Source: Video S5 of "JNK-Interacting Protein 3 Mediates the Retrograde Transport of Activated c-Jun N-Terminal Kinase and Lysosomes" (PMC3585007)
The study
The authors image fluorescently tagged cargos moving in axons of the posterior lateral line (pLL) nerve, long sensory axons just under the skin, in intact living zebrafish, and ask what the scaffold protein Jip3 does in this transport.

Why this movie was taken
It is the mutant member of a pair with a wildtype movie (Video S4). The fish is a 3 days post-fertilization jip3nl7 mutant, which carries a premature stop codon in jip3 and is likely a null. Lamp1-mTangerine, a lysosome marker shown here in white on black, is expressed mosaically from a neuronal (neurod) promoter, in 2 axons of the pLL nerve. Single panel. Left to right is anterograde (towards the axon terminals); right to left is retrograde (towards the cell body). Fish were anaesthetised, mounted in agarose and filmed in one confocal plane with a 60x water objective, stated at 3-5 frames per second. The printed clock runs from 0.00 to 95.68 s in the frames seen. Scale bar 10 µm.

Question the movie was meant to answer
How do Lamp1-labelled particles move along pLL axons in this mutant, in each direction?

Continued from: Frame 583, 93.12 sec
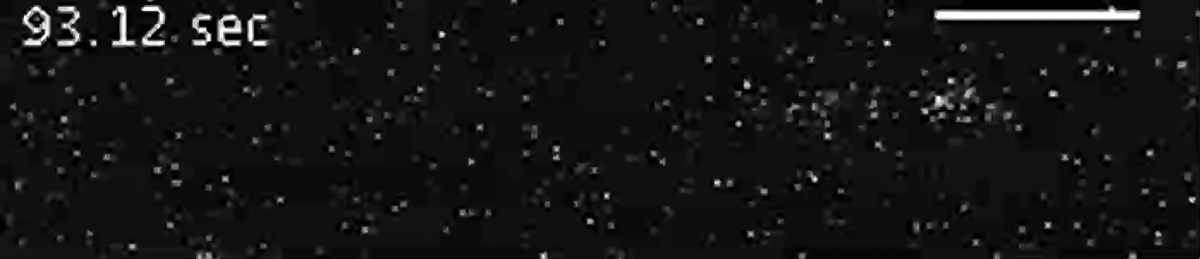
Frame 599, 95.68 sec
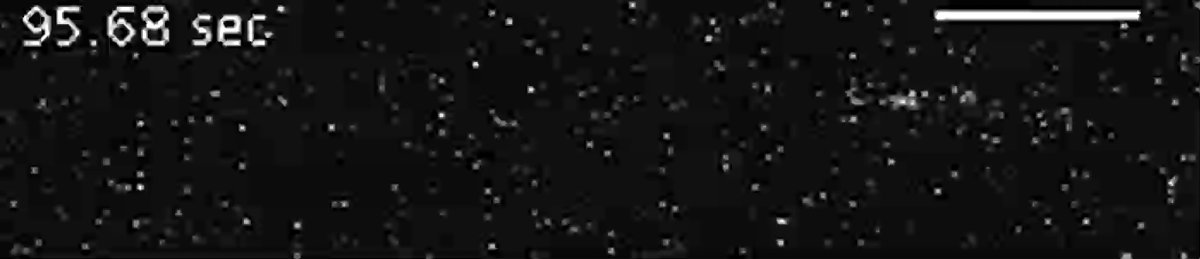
Kinesin-type and dynein-type transport both appear to carry Lamp1 signal away from the parked cluster in this last stretch, in opposite directions. A faint organelle leaves its terminal side and covers about 3 µm at roughly 1.3 µm/s. It may have been released there or only passed by, so the site does not look like a complete roadblock.

At the same time, part of the cluster draws off about 1.5 µm toward the cell body at roughly 0.6 µm/s, leaving fainter signal behind. Its steady course fits a slow dynein-type step better than flicker, although an outward organelle arriving from the cell-body side meets it near the end and adds to the brightness there. The diffuse patch also creeps outward by about 1 µm, so it is not fully stalled.

Across the movie, vigorous outward runs persist without Jip3. Returns are concentrated in the first 40 s but recur: one organelle stepped back until about 62 s, another reached the cluster from the terminal side near 64 s, and a third ran back until about 72 s. That pattern is consistent with impaired lysosome return, but with two axons and dim cargo, only quantified comparison with wildtype can establish it.

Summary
Two pLL axons carry Lamp1-tagged organelles, probably lysosomes and late endosomes, along microtubules whose plus ends face the terminals. Kinesins would therefore drive the outward runs and dynein the returns, although neither motor is visible here. Without Jip3, cargo still moved both ways. In the first 12 s most moving organelles were returning, some over 12-17 µm, and returns recurred more faintly until about 72 s, with a slow step by part of the parked cluster at the end. Outward runs became the majority as the movie went on. One organelle crept at about 0.2 µm/s near 48 s, was overtaken by about 56 s, then recovered intermittently and merged with the parked cluster near 85 s. In the offset row, probably the second axon, a bright organelle and its companion ran outward at roughly 1-2 µm/s from about 60 s. The leader stalled near 74-75 s, the follower caught up, and they travelled together until 85-88 s, when they slowed and dimmed where the axons converge. Net motor pull thus seems to vary organelle by organelle.

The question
The movie answers this partly. Anterograde transport is clear: about a dozen organelles run outward, mostly at 1-2 µm/s with pauses and slow phases (64.96 and 77.12 s show the offset pair before and after meeting). Retrograde transport is present but scarcer, about eight organelles: the early ones move at 0.6-1.5 µm/s (12.16, 24.32 s), and later, dimmer ones reach 1-2 µm/s (44-48, 56-64 and 62-72 s). Jip3 is therefore not strictly required for movement in either direction, nor for fast returns. The wildtype movie, Video S4, looks different: returning runs outnumber outward ones and continue throughout. That contrast fits a selective weakening of lysosome return, as expected if Jip3 links cargo to dynein; purified JIP3 forms an active complex with dynein and dynactin (PMC9799976), and zebrafish jip3 mutants have reduced retrograde Ret51 transport in sensory axons (PMC6718271). One pair of movies, dim cargo and one focal plane cannot establish it; counts, speeds and run lengths from many axons would.

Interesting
1. Two organelles met near 74-75 s and moved outward together for over 10 s, their joint length varying between about 1.4 and 2.6 µm. This could be tethering or fusion. I am confident of the joint travel and unsure of fusion, since they dimmed unresolved. Photoconverting one organelle and looking for mixing of its tag with its partner's would test it.

2. A cluster stayed at one site for most of the movie (0.00, 48.64, 77.12 s) while outward cargo, and one returning organelle, reached it; others appeared to leave from either side. It may be a docking site, local crowding or stalled cargo. I am confident that it persists, but not why. Imaging it with mitochondria, microtubule and acidity markers, in wildtype too, would help.

3. The creeping organelle was overtaken in its own row, then regained about 1.2 µm/s near 64 s. This suggests a temporary, cargo-specific restraint, such as few engaged kinesins or opposing dynein. I am fairly sure, since the bright one stayed slow and the dim one fast. Faster single-axon imaging with tagged motors, or acute dynein inhibition, would separate these.

